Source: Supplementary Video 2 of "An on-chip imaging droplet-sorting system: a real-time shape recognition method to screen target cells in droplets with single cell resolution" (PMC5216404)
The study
The authors built a microfluidic chip that encloses live plankton in aqueous droplets in fluorinated oil, recognises cells in camera images by template matching, and uses high-voltage pulses to deflect chosen droplets into one of two collection channels. They tested it on a mixture of two unlabelled microalgae, the flagellate Dunaliella tertiolecta and the diatom Phaeodactylum tricornutum.

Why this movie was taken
It illustrates the collection channels in a dual sorting experiment with a mixture of live cells, in which droplets holding a single cell of each species were meant to go to separate channels. The view is unstained, greyscale transmitted light; no marker or fluorescence is used. The large circles are droplets (about 1 nL each in the chip's traps). The first and last frames show one field without labels; which collection channel it is, and whether other views appear in between, is not stated. Frame interval and scale are not given.

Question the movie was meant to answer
What do the collected droplets contain, how many cells are in each, and how do those cells behave?

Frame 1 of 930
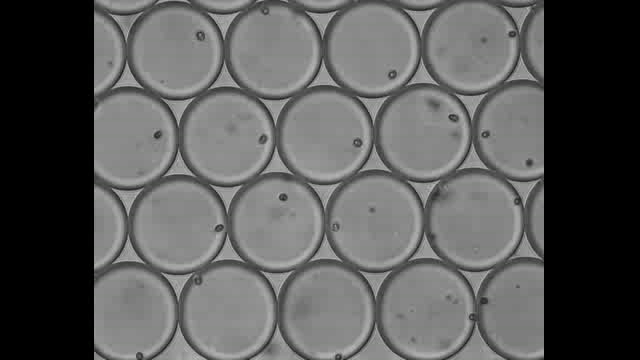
Each droplet is a tiny closed pond: about a nanolitre of watery medium sealed by fluorinated oil, so a cell inside can move and exchange gas but cannot leave. Two algae went into the sorter. Dunaliella tertiolecta is known as a wall-less green alga, ovoid and about 10 µm long, that swims by beating two anterior flagella. Phaeodactylum tricornutum is a diatom, often a slender spindle, with no flagella for swimming; at most it glides on surfaces. Shape and motility should therefore identify cells without a stain, and show whether they survived sorting.

Most droplets here hold one compact, oval to round cell with a dark outline, and I see no clear spindles. If the droplets are near 1 nL, these cells are roughly 10 µm long, so this is probably the Dunaliella collection. Occupancy is not perfect: one droplet, second row at the right edge, contains two cell-like bodies, while several others carry smaller or blurred specks that could be debris or out-of-focus cells. Flagella are too thin to resolve. Many cells lie close to the droplet boundary, as confined swimmers often do, but drift or settling could also put them there. A single frame cannot tell whether they are swimming; later positions will.

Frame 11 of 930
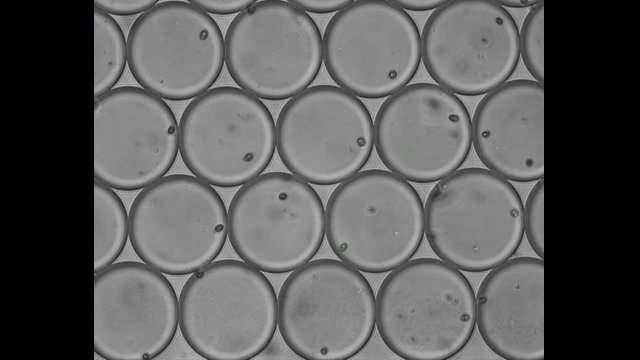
Many of these cells are alive and swimming. The droplets stay put, yet cells in neighbouring droplets travel in different directions. In the second droplet of the second row, the cell moves about two and a half body lengths, first along the boundary and then turning inward, while faint specks in the same droplet hold still. In the top row, another cell moves past a stationary speck. Bulk flow or settling would have carried those specks too, so the cells are probably propelling themselves with beating flagella, which remain unresolved. This strengthens the identification as Dunaliella.

The third-row cell in the third droplet keeps almost the same distance from the boundary as it moves, supporting the idea that the curved interface guides swimmers. Other cells barely move, including both bodies in the two-cell droplet. They may be resting, stuck to the interface or damaged; this short interval cannot distinguish these, and stillness alone does not mean death.

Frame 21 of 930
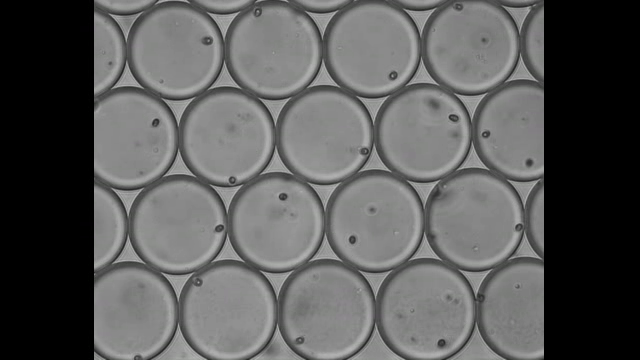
Confinement is now shaping the swimming: some cells keep close to the curved oil interface, while others meet it and then stall or turn back. In the fourth row, the cells in the third and fourth droplets each travel about three and a half body lengths round their droplets, but not pressed to the edge: both bow inward and swing out again, the third-droplet cell coming about halfway in toward the centre. The top-row cell in the fourth droplet runs even farther, about four body lengths, and holds nearer its rim. By contrast, the second-row cell in the second droplet swims quickly to the interface, then only creeps along it.

Guidance can be escaped, which qualifies my earlier example: the third-row cell in the third droplet turns from the boundary into the interior, as does the second-row cell in the first droplet. In Chlamydomonas, flagellar contact with a wall helps steer cells away; something similar is probable here, but unresolved.

Both bodies in the two-cell droplet, and several single cells, stay in place. Staying put is not the same as inactivity: the third-droplet cell of the top row rocks slightly from frame to frame, while the lower body of the pair does not stir. Motility varies across the collected population.

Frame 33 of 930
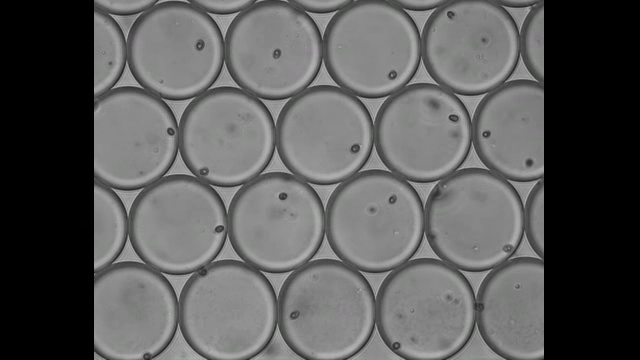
Many motile cells alternate between straight runs through the medium and turns at the oil interface. The third-row cell in the third droplet finishes its inward turn as a nearly straight run of about five body lengths, past a speck that does not move. The top-row cell in the second full droplet leaves the rim for the centre. In the fourth row, the cell in the third droplet first follows the edge, then peels away.

Other swimmers do not leave the edge at all. The fourth-row cell in the second droplet shuttles back and forth along a short stretch of the upper left rim, as it has since the start, and its neighbour in the fifth droplet does the same on the left rim. Staying by the oil can therefore be an active mode.

The second-row cell in the first droplet shows an encounter: its long axis points at the interface on approach, then swings partly round, and the cell begins edging along the rim. Unequal beating of the two flagella, or simple contact torque, could turn it. In the second droplet, the stalled cell resumes, making a shallow loop inward and back, so stalling is reversible.

Headings differ between droplets, giving no sign of a shared response to light. Both bodies in the two-cell droplet and a few single cells make no progress.

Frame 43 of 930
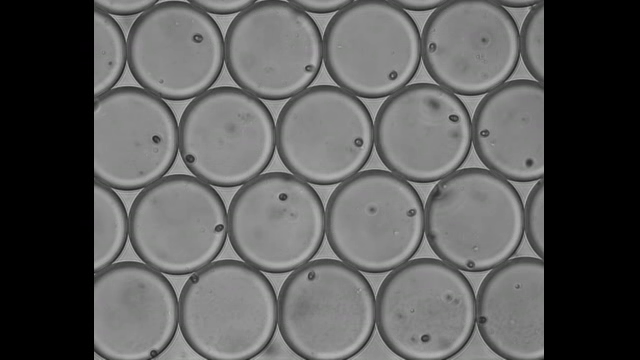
Some turns now appear to come from the cell itself, with no visible push from the side wall, so my earlier picture of straight runs broken by turns at the oil was too narrow. The top-row cell in the second full droplet swims out from the centre, then bends by nearly a right angle while still well inside, before reaching the rim. A brief imbalance between its two flagella could produce this, though contact with the droplet's unseen top or bottom surface is also possible.

The second-row cell in the first droplet rotates its long axis through roughly half a turn as it leaves the rim, so escape involves reorientation rather than passive drift. The top-row cell in the first full droplet has by now closed a full clockwise circle, about one body length across, since the first frame. Its long axis points along the radius throughout, so the body swings like a clock hand about its inner end, probably held there on the top or bottom surface and driven by its flagella.

Rim-following continues elsewhere, notably in the third-row fourth droplet, covering about four body lengths. In the two-cell droplet, the upper body tips from a short to a longer outline and moves slightly toward the rim, while the lower one does not change.

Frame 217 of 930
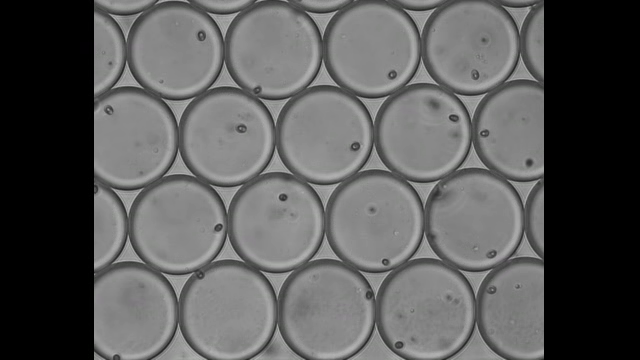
The sealed cells remain motile over this longer interval, and the differences between them persist, which points to attachment or cell state rather than brief pauses. Roughly half the cells keep touring their droplets. The fourth-row cell in the fourth droplet sweeps clockwise from the top rim to the bottom left, while its neighbour in the third droplet climbs the right rim the other way. The third-row cell in the third full droplet reaches the lower left rim, then reverses. These opposing paths argue against a shared swirl and fit self-propulsion.

A second group works locally. The cells in the first full top-row droplet and the third second-row droplet each make between four and five clockwise turns on a circle about one body length across, as a cell swinging about an anchored end would. The fourth-row cell in the second droplet shuttles along its upper left rim throughout. Dunaliella tertiolecta is known to stick to glass by its flagella and then sway about that point [PMC7582954], so anchoring is plausible here, though on an unseen droplet surface.

A third group makes no progress, but most of its single cells keep rocking, so they are probably alive and held. In the two-cell droplet, the upper body shifts by about 0.4 body length before frame 60 and then settles, still rocking; only the lower body is inert. No division is visible.

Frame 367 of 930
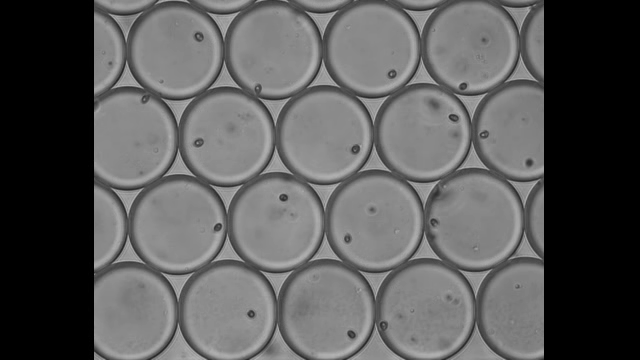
The behavioural states prove changeable, so they are modes of a live swimmer rather than fixed differences between individuals. The fourth-row cell in the second droplet, which had shuttled along its upper left rim since the start, breaks away near frame 225 and swims straight across to the lower right rim, lingers there, then crosses back and forth. The top-row cell in the second full droplet does the opposite: it stops roaming and from about frame 280 shuttles along the lower left rim. Release from, or capture by, the surface would explain both, as would a change of beat.

The roamers remain flexible in their paths. The fourth-row cell in the fourth droplet, which swept clockwise before, now runs counterclockwise from the top rim down the left side, and the third-row cell in the fourth droplet also reverses from clockwise to counterclockwise, so neither a droplet swirl nor a fixed turning bias explains circling. The second-row cell in the second droplet reaches the left rim twice and leaves both times, so contact redirects it rather than trapping it.

The first top-row cell keeps turning clockwise in place; the third second-row cell does so too, and faster, each turn shortening from about 36 to 29 frames. Both bodies in the two-cell droplet stay nearly in place. No cell visibly divides or bursts; the cells missing from the two clipped fourth-row droplets swam beyond the field edge.

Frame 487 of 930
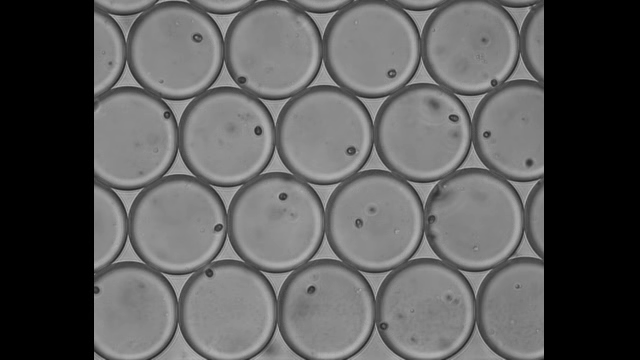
The switching runs both ways in one cell: the fourth-row cell in the second droplet returns to the same upper left rim it left, reaching it near frame 380, and shuttles there for the rest of the interval. Going back to the same place hints at something local that holds it, such as an adhesive patch of interface, though chance is not excluded. The top-row cell in the second full droplet likewise keeps to a short stretch of its lower left rim.

The other swimmers remain vigorous. The fourth-row cell in the fourth droplet crosses from the lower right and ends beside the left rim, almost where it was before, so similar endpoints can hide long trips. Several cells tour counterclockwise, but the third-row cell in the third droplet reverses at the bottom, arguing against a common swirl.

The second-row cell in the third droplet makes about three more clockwise turns, with a tiny bright point at its inner side staying at the centre of the circle, as an anchor would. After about frame 465 it swings out of that circle toward the lower left, so the hold has probably slipped or been remade. In the two-cell droplet, the upper body draws back about 0.4 body length and shortens in outline as if tipping on end; the lower one stays fixed. No cell divides.

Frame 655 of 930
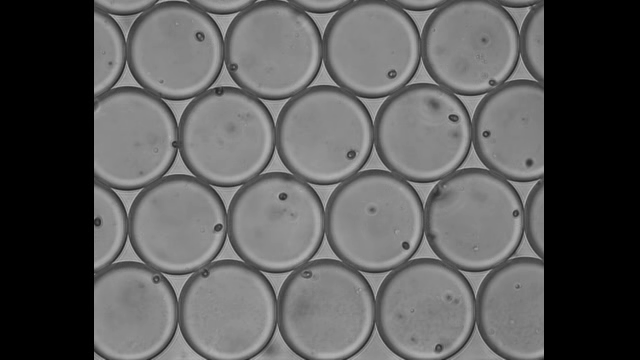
The population remains a mix of roamers, rim shufflers and cells turning or rocking in place, and exchange between modes continues. The top-row cell in the second full droplet leaves its lower left rim near frame 530, crosses its droplet to the upper right, and by about frame 605 is back shuttling along the same lower left stretch. The cell of the clipped first fourth-row droplet comes in from the field edge and settles along the upper right rim. The fourth-row cell in the second droplet still shuttles at the upper left, so its local mode is not a brief pause. Surface contact or weaker beating could explain all three.

Contact with the oil also seems to slow motile cells. The fourth-row cell in the fourth droplet edges clockwise along the top rim, then moves about twice as fast once it turns inward. Hydrodynamic drag is a plausible cause, though vertical motion is hidden. The third-row cell in the fourth droplet leaves rim debris and circles counterclockwise, so that contact did not hold it permanently.

The second-row cell in the third droplet now circles clockwise about a centre shifted by most of a body length, and at first more slowly, about 45 frames a turn. The pair and other non-travelling cells stay put, with no division visible.

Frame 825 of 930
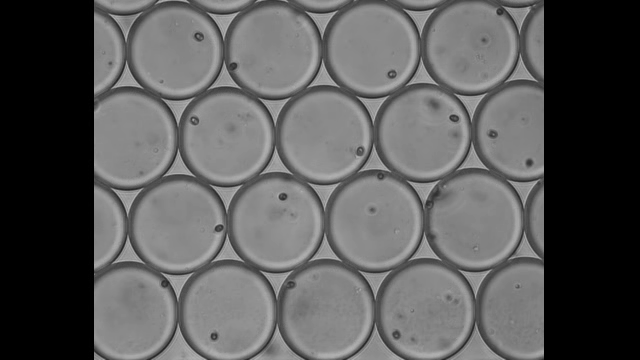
The cells can leave their local mode as well as enter it, so roaming and shuffling look like interchangeable states of a live swimmer. The fourth-row cell in the second droplet, confined to the upper left rim in the last two notes, leaves it near frame 735 and then crosses its droplet repeatedly, ending with a run to the bottom. Its flagella therefore still work, and surface contact or an altered beat had probably held it there. The third-row cell in the third droplet does the opposite, running quickly up the right side and then lingering at the top rim. The second-row cell in the second droplet, a former tourer, now paces between the upper left and top rim on inward-bowing arcs, about 47 frames per round trip.

The upper body in the two-cell droplet slides away from the rim by about half a body length, mostly between frames 797 and 821, passing from a round, end-on outline to a longer one, while its partner has not moved. So quick a step after long rest suggests an attached live cell shifting its hold.

The third-row cell in the fourth droplet passes through rim debris without being caught. Two cells in clipped left-hand droplets leave view after reaching the field edge. Several single cells stay in place, and none divides.

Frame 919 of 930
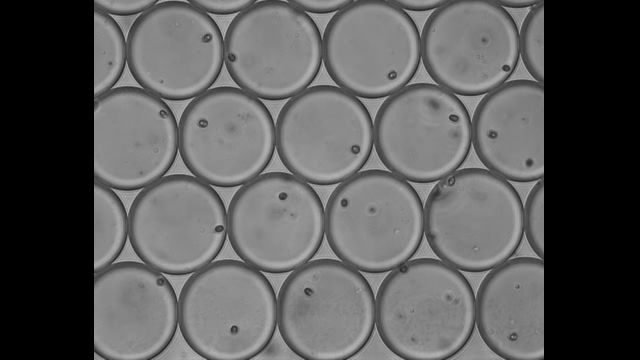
The roamers still pass between open medium and interface at full vigour near the end of the recording. The third-row cell in the third droplet ends its wait at the top rim: it crosses the interior to the left side and then the bottom, follows the rim briefly, then crosses the whole droplet, passing the central speck without shifting it. The speck is probably at another depth, so this also suggests cells use the droplet in three dimensions.

Surfaces delay these cells without keeping them. The third-row cell in the fourth droplet crosses quickly, slows against the rim debris, then slips clockwise past it. The fourth-row cell in the fourth droplet pauses at the lower right before swimming to the top, probably by reorienting its flagella. Others stay local: the top-row cell in the second full droplet and the cell in the first fourth-row droplet keep to short stretches of rim, and the first top-row and third second-row cells go on turning clockwise on the spot, about 41 and 36 frames a turn.

A cell that left view in the clipped second-row droplet has returned along the top rim. The upper body of the pair stays where its last step left it. No cell divides or bursts.

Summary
Each droplet works as a sealed pond of medium in oil, and most of its algae swim on their own power. By frame 11, neighbouring cells headed different ways past motionless specks, which argues against bulk flow. By frames 21–43, swimmers kept near the curved interface, stalled at it, turned back inward, or bent their course in open medium. Flagella, though unresolved, probably drive this. All ten swimmers that could be compared moved more slowly beside the oil than in the interior, by a factor of about 1.4 to 3.4 in projected speed.

The population stayed mixed, but cells changed mode. The fourth-row cell in the second droplet shuttled along its upper left rim from frame 1, crossed its droplet around frames 225–375, returned to the same rim until about 735, then roamed again. The top-row cell in the second full droplet did the reverse, settling at its lower left rim from about 280, with one excursion near 530–605.

Two cells turn on the spot, clockwise, throughout: the first full top-row droplet and the third second-row droplet. Most other non-travelling single cells rock slightly. In the pair, the upper body tips and shifts in steps; the lower never moves. No division or bursting was seen.

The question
Partly answered. Of about 18 largely visible droplets, 17 hold one compact oval cell and none is clearly empty. The exception, at the right edge of the second row, holds two cell-like bodies (clearest in 1, 217 and 919), of which only the upper has the outlined look of the other cells; the lower could be a dead or out-of-focus cell, or debris. Specks, rim debris and clipped droplets leave small doubts. Oval shape plus swimming, circling or rocking makes most of these probably *Dunaliella*, still alive after sorting. I saw no clear *Phaeodactylum* spindles, though that diatom also has an oval form. One field is shown throughout, so the other channel, overall purity and lost cells cannot be judged.

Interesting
1. The two cells turning on the spot trace closed clockwise circles about one body length across. The top-row one completes about 22 turns at a steady 41 or so frames each, its long axis always along the radius. The second-row one speeds from about 37 to 29 frames a turn, then near frame 465 moves its centre by most of a body length and slows to about 45 before recovering to 36. I am sure of the circles, fairly sure that the top-row body swings about its inner end, and only guessing that its flagella hold it. *D. tertiolecta* does stick to glass by its flagella and sway there [PMC7582954]. High-speed imaging at several depths would test this.

2. Roaming and rim-shuttling are interchangeable in some cells. I am sure of the switching, not its cause: beat changes or reversible adhesion are possible, and the returns to the same stretch of rim lean toward something local. *Chlamydomonas* in droplets also switches between motility states and circulates along the boundary [PMC9683786]. Droplets with different surfactants could test adhesion.

3. Stillness is rarely complete. Non-travelling single cells rock well above the level of inert specks, least clearly the second-row cell in the fourth droplet, so most are probably alive and held. Only the lower body of the pair is inert. A viability dye, chlorophyll spectra and unpulsed controls would show whether sorting injures cells.

